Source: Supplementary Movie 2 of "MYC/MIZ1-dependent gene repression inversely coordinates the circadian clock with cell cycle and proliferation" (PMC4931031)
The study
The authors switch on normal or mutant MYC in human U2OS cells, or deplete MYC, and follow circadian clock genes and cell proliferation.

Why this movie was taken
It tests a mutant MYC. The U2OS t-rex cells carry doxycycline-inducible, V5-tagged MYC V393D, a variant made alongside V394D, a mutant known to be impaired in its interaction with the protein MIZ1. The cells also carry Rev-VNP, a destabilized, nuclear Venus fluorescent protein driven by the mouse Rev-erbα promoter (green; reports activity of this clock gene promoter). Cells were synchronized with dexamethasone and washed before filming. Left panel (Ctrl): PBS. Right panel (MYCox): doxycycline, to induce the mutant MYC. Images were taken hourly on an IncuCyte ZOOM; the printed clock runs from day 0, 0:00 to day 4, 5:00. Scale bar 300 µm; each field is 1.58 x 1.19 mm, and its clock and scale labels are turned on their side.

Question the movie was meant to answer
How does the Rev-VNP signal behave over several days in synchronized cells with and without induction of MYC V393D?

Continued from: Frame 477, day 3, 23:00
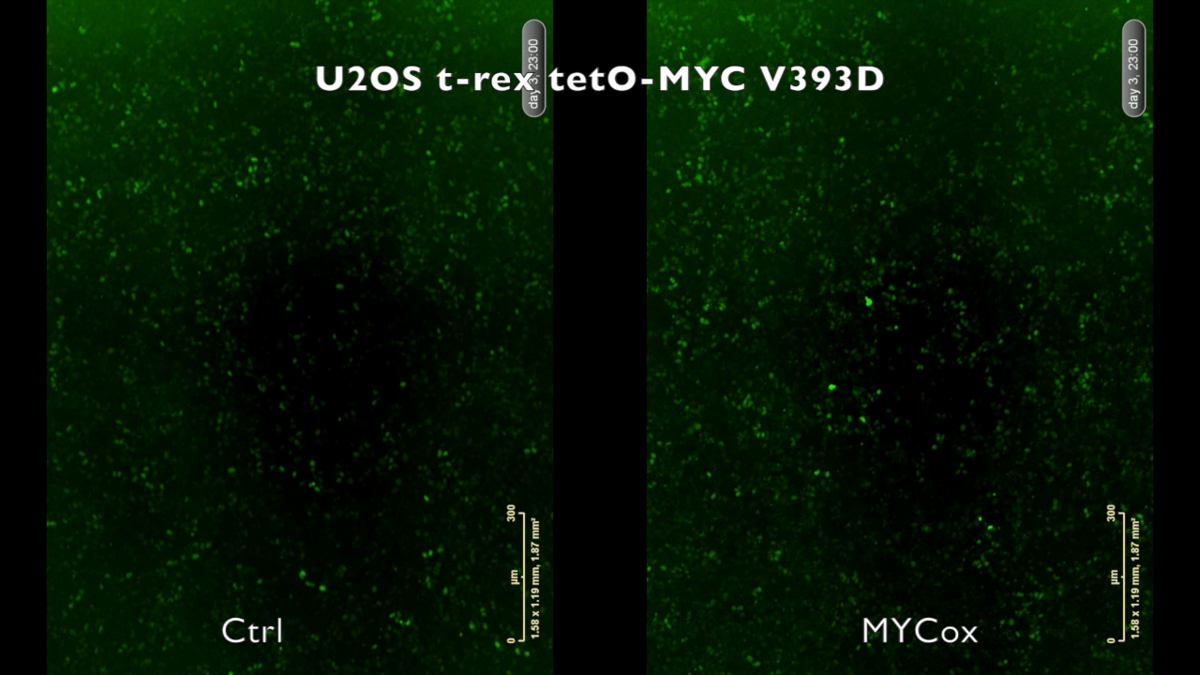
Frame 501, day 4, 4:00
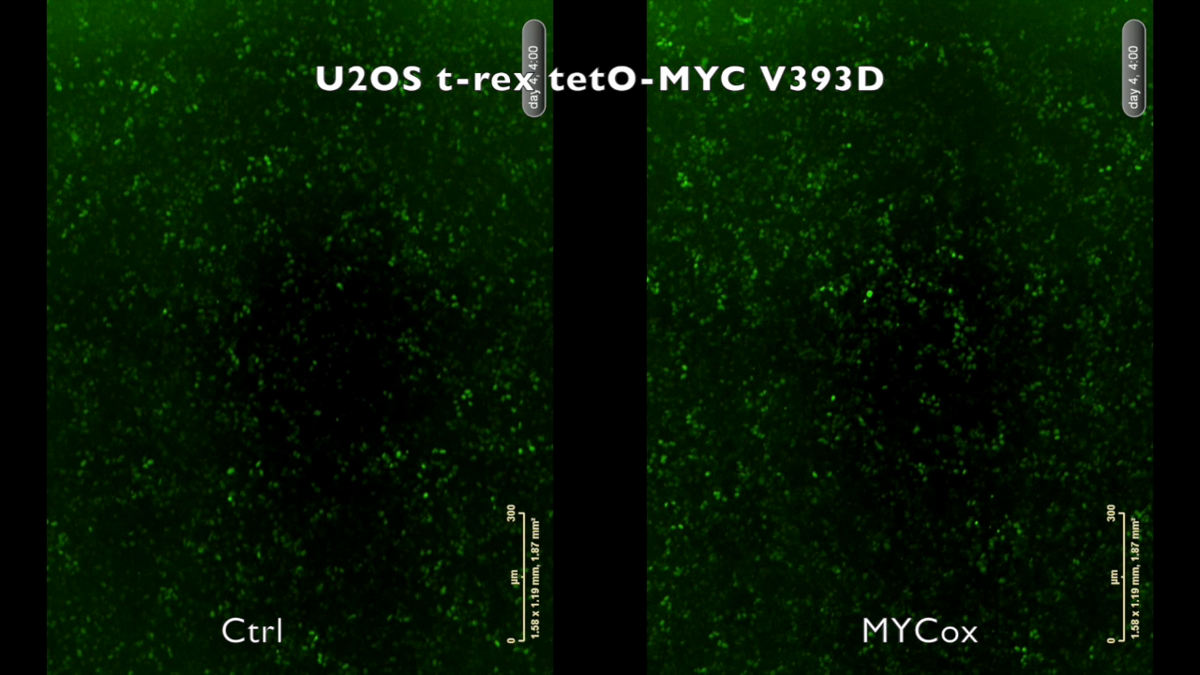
Most cells in both cultures have begun a fifth round of Rev-VNP expression, so the clock is still cycling more than four days after one dexamethasone pulse. Control nuclei lift from about 96-97 h and are clearly brighter and more numerous by 100 h, while those in the dark centre lag again. The last two lifts began near 43 h and 68 h, so the cycle remains slightly longer than a day. PER and CRY have probably cleared enough for CLOCK-BMAL1 to drive the promoter.

Cells induced for MYC V393D climb at least as early and strongly, with nuclei in their dark centre leading rather than lagging. The same dim part of the field therefore runs late in one culture and early in the other, which points to local differences in phase rather than poor detection alone. The lag seen in the last decline does not carry into this rise, which weakens the case for a consistent mutant-driven delay.

The compact cell beside the dark centre stays bright to 99 h, then shrinks and dims within an hour, through death, division or flattening. The long-lived bright cell remains.

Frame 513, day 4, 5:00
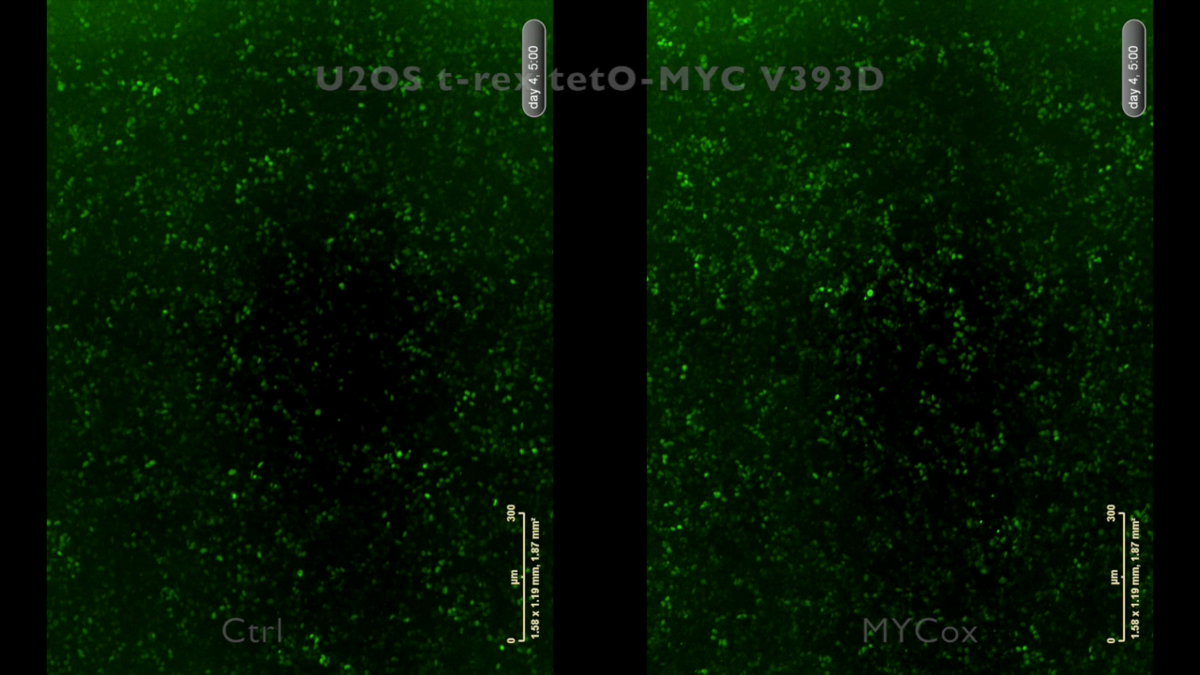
Most cells in both cultures are still raising Rev-VNP as the movie ends, so the fifth cycle is under way but its peak is not captured. Over this last hour the gain is small: control nuclei brighten slightly, including faint ones in the dark centre, and those induced for MYC V393D do the same in the crowded region and around their own dark centre. CLOCK-BMAL1 is probably still driving the promoter faster than Venus is degraded.

Across the four days, both cultures show four complete rises and falls, at intervals of roughly a day, after a single dexamethasone pulse. If the mutant was well expressed, which this movie does not show, MYC V393D leaves the oscillator running. In the study's companion movie, cells induced for normal MYC behave differently: reporter output is already higher than in its control by 9 h, lingers in one broad hump near 41-44 h, and is nearly flat from about 74 h while its control cycles on. The contrast fits a need for MIZ1 binding, and depleting MIZ1 is reported to rescue rhythms lost to excess MYC (PMC13232071). Neither movie shows MIZ1 or the amount of MYC, and a small effect of the mutant on timing or amplitude remains unresolved.

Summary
Each U2OS cell runs a feedback loop: CLOCK-BMAL1 activates Rev-erbα, Per and Cry, then PER and CRY accumulate and shut that activation down. Rev-VNP reports the Rev-erbα promoter, and its destabilized Venus fades soon after transcription falls. Only the reporter is visible here; the PER/CRY steps come from other work.

After one dexamethasone pulse, most cells in both cultures cycled together. Rev-VNP peaked at about 7-8 h, 29-30 h, 52-54 h and 77-84 h, and was lowest near 17 h, 40-42 h, 67 h and 92-94 h. A fifth rise began at about 96 h and was unfinished at 101 h. The period was therefore about 25 h. Nuclei returned within hours, too fast for division, so the troughs reflect lost expression rather than lost cells. Visible nuclei multiplied several-fold between the first and second peaks, more than a day of growth could supply, so stronger reporter output per cell probably accounts for most of that gain. Troughs grew shallower, from about a third of the preceding peak in the second to about half in the fourth, as expected if individual clocks drift apart.

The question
Rev-VNP oscillated with a period of about a day in both cultures, through four full cycles and into a fifth. With MYC V393D induced, cells still activated and repressed the promoter: bright frames at 30, 54 and 82 h and dim ones at 17, 42, 67 and 94 h show this. In the companion movie, normal MYC gave one broad hump near 41-44 h and an almost flat signal from about 74 h, while its own control cycled on. The mutant thus lacks this disruptive effect, which fits a need for MIZ1 binding: depleting MIZ1 is reported to rescue rhythms lost to excess MYC (PMC13232071). A competing account stresses MYC raising REV-ERBα itself, possibly alongside MIZ1 (PMC5376640). Mutant expression and MIZ1 are not shown, so weak induction is not excluded.

Whether the rhythm is wholly unchanged is less clear. Induced cells ran up to about an hour and a half behind in the second to fourth rises and the second and third falls, and about two hours behind in the fourth fall, yet shared the trough at 67 h and rose at least as early at about 96 h. The lag in the early rises was greatest at the sparse end of the culture. The control wells of the two movies also differ by up to about two hours, so one field per condition cannot assign this lag to the mutant.

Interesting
Cells in the dark centre drifted from the rest, in opposite directions: in controls they restarted an hour or two late at the third and fourth troughs, whereas with doxycycline they led the fifth rise. The same background dimness in both fields cannot by itself explain opposite shifts, so local phase differences, set by density or shared by sister cells, are plausible. Confidence is moderate. Flat-field correction and single-nucleus tracking with lineage would test it.

One doxycycline-treated cell beside the dark centre brightened through the first trough, from about 12 h, and stayed at the display limit from about 28 h to the end. It may have a stalled clock, failed Venus degradation, or be a compact, dying or autofluorescent cell, or a merged clump. Its persistence is clear, but its cause is not. A constitutive nuclear marker, phase images and a viability dye would help.

Some unusually bright cells vanished within an hour, at 57, 70 and 74 h. Another, compact for some 18 h, fragmented at 86 h, probably by apoptosis. Brightness can therefore report rounding rather than promoter activity. I am fairly sure for the fragmenting cell, less so for the others. Caspase and mitosis markers could distinguish these fates and show whether the mutant affects death.

